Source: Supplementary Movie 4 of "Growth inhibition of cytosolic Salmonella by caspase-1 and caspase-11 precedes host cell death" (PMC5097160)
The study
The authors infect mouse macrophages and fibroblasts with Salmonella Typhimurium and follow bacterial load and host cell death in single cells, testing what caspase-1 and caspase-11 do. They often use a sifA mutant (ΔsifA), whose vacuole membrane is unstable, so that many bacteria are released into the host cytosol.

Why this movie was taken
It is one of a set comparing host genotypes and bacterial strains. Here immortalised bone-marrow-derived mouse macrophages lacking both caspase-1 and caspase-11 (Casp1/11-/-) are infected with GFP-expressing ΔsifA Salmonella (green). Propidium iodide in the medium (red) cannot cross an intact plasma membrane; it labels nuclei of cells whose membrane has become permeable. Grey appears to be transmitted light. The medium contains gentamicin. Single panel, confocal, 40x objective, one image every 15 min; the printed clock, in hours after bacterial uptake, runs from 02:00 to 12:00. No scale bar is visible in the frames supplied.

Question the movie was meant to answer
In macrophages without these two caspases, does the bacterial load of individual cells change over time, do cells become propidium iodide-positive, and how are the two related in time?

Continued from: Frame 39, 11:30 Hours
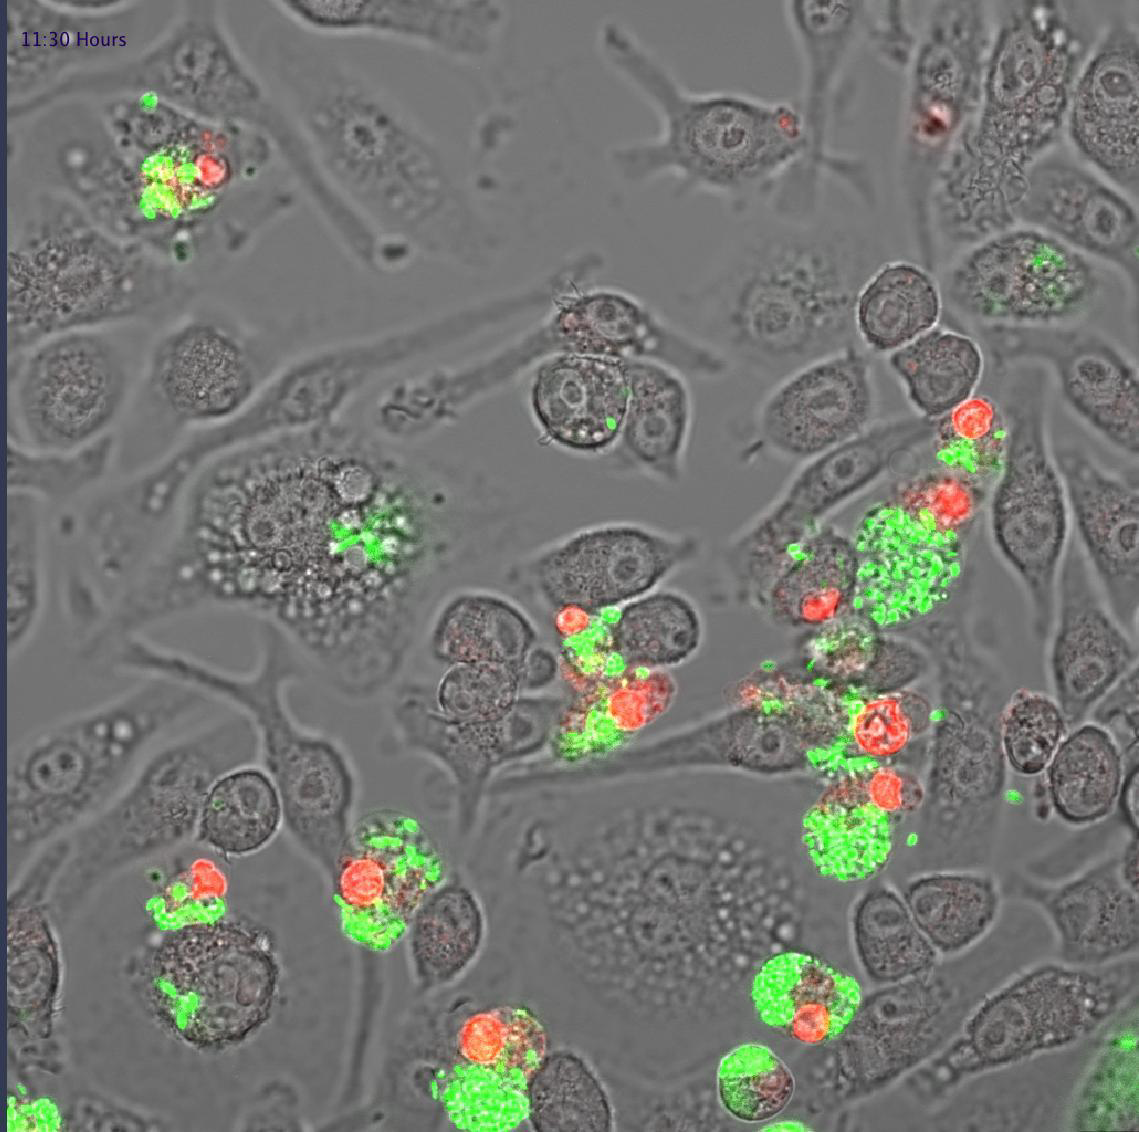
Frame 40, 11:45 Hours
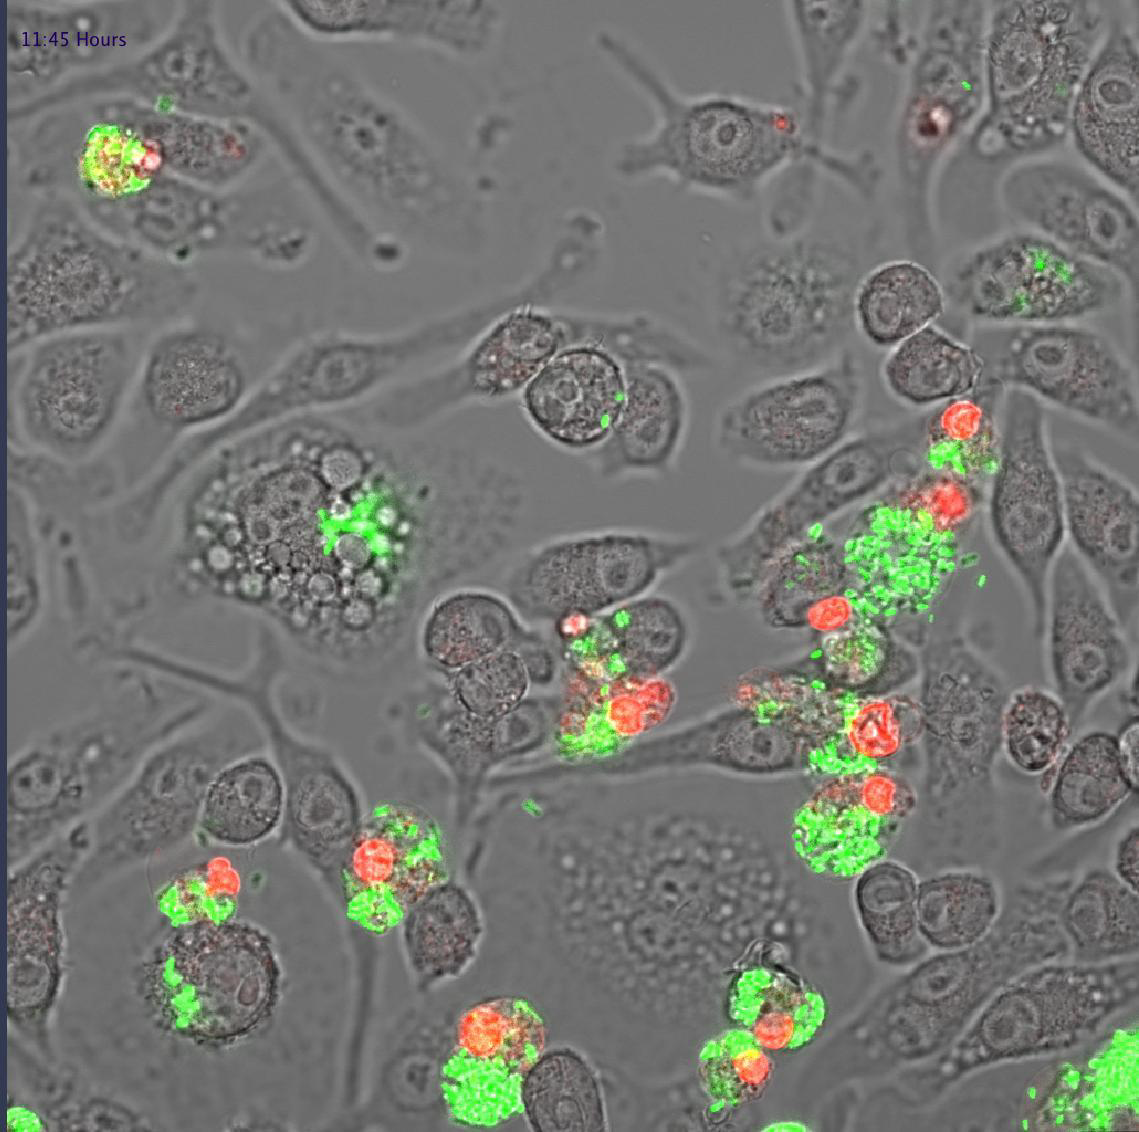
The last densely packed round host near the lower edge now lyses. At 11:30 it was sealed, with bacteria crowding one side and no clear nuclear label; by 11:45 its nucleus is strongly propidium iodide-positive and its bacteria have loosened into clumps and rods. Load again preceded membrane failure, but this host held out for about an hour after its similarly packed neighbour labelled, so timing differs between cells. The two corpses now touch, and folded membrane rises beside the earlier one, possibly a living macrophage ruffling to engulf it.

Two infected macrophages keep unlabelled nuclei. GFP extends into a longer band in the round cell beside a lysed host, suggesting growth, while the large vacuolated macrophage retains its rod cluster among vacuoles that look larger, though focus contributes.

The outlying corpse compacts and shifts against an elongated macrophage that contains propidium iodide specks, supporting piecemeal efferocytosis. More single rods lie outside lysed hosts, consistent with bacterial release; their viability is unknown.

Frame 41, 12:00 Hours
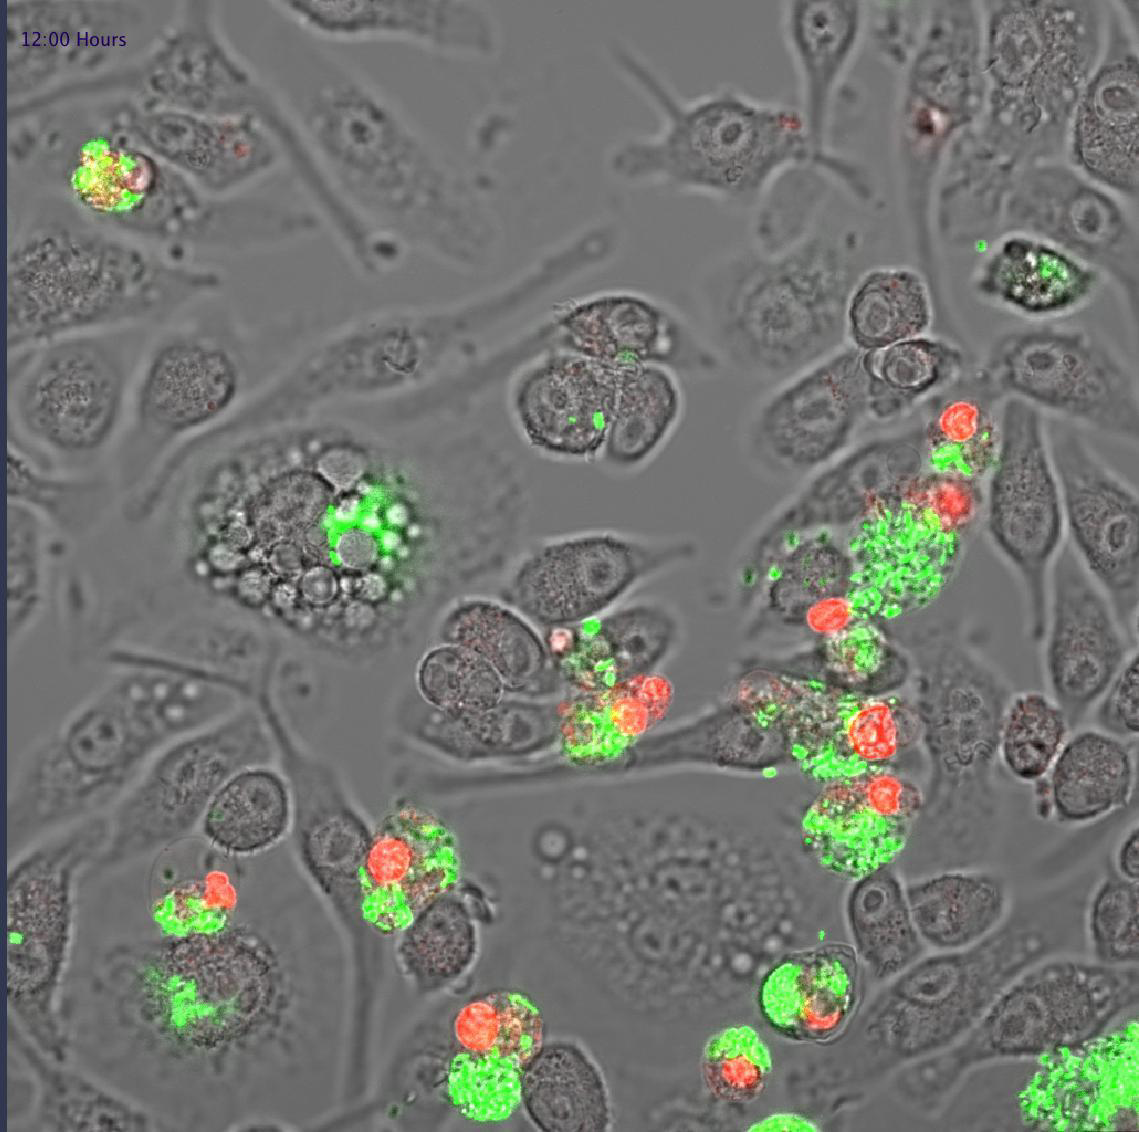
Loaded macrophages gain no clearly new propidium iodide-positive nucleus in this last interval, but one infected cell starts to collapse. The spread, GFP-speckled macrophage in the upper group shrinks into a dense, dark, granular body without label. This resembles the slower route seen earlier, with collapse before permeabilisation, though its membrane failure, if it comes, lies beyond the movie.

A living macrophage has probably engulfed one lower-edge corpse. The folds beside it have become a smooth envelope around its bacteria and distorted, labelled nucleus, and it has separated from the other corpse. This is the strongest sign of whole-cell efferocytosis here, although the corpse's own ballooned membrane could look similar. Whether the bacteria survive there is unknown.

The large vacuolated host and the round host beside a lysed cell still exclude the dye, but blurred GFP prevents judging growth. Overall, without caspase-1 and caspase-11, several hosts filled with bacteria over hours before permeabilising, at no fixed load, while most visibly uninfected neighbours stayed intact.

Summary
Macrophages take up Salmonella into vacuoles, and ΔsifA bacteria often escape into the cytosol. There, caspase-1 and caspase-11 would normally trigger early pyroptosis. In these cells lacking both, the infection began lightly at 02:00, with one or a few foci per host. Until about 05:00, load showed no sustained rise and macrophages, some infected, continued to divide. One remnant already dead at the start and one cell that collapsed by 03:00 took up propidium iodide only later, resembling apoptosis with secondary necrosis; neighbours then handled the debris. No further convincing lysis occurred until 09:30.

Probable replication appeared in a few hosts from 05:30 and became clear between 08:15 and 09:30, when bacteria packed around the nuclei of still-sealed cells. The field's GFP-bright area rose about fivefold in those 75 minutes and about fivefold again by 10:45, then levelled off as hosts died. About fifteen loaded hosts labelled between 09:30 and 11:45, most from 10:15 to 11:15. Some labelled within one imaging interval, their bacteria loosening into separate rods; others collapsed or turned granular up to about an hour and a half earlier. By 12:00, labelled, bacteria-filled corpses lay among mostly intact, visibly uninfected macrophages, so the expanded niche was confined to a minority of cells.

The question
Largely yes for order in time. Load rises in individual cells, and many loaded cells become propidium iodide-positive afterwards. The best sequences are the round lower host (scattered foci 08:15, crescent 09:00, packed but sealed 09:45, labelled 10:00), the spindle-shaped host (packed and sealed 10:30–10:45, labelled 11:00) and the last round lower host (sealed 11:30, labelled 11:45). Sealing lasted about an hour or more after heavy loading, with no fixed lethal load. Early labelled corpses were not visibly heavily loaded.

The companion movies of the same mutant give a comparison. In wild-type macrophages the GFP-bright area stays low for the whole ten hours, and propidium iodide-positive cells are present from 02:00. In Casp11-/- cells it rises about sevenfold, also with labelled cells from 02:00. Here it rises nearly seventyfold. This fits the two caspases together limiting bacterial growth, but it is one field per genotype, starting loads differ, and a single optical plane limits counting. The movies cannot show that load causes death.

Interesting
Two forms of death may coexist. Some hosts lysed abruptly (10:00, 11:00); others shrank, blebbed or turned granular long before labelling (a central host, 09:30 to 10:45; the mid-field host, 09:30 to 11:15). In other work, Casp1/11-/- macrophages responding to cytosolic flagellin die by slower, caspase-8-dependent apoptosis with later membrane failure [PMC5830643]; abrupt cases could be physical or necrotic rupture. I am fairly confident of the morphologies, not the routes. Imaging caspase-3/7 and caspase-8 reporters, with caspase-8 or RIPK3 inhibition, would test this.

Some hosts load late. The large vacuolated macrophage shows little GFP until about 10:45, yet holds a strong cluster among enlarging vacuoles by 12:00; a spread macrophage beside a small lysed host goes from faint GFP at 10:15 to a broad band by 12:00. Reinfection by released bacteria, late replication onset, or focus could explain them; confidence is low to moderate. Z-stacks, photoconvertible bacteria and a vacuole-membrane marker would separate these.

Neighbours probably engulf infected corpses: specks beside clear nuclei from 05:45, and a smooth envelope around a lower corpse at 12:00. This could clear bacteria or transfer them. Confidence is moderate for debris uptake, low for transfer. Membrane-labelled macrophages, a phagosomal pH sensor, and blocking phosphatidylserine recognition would test it.

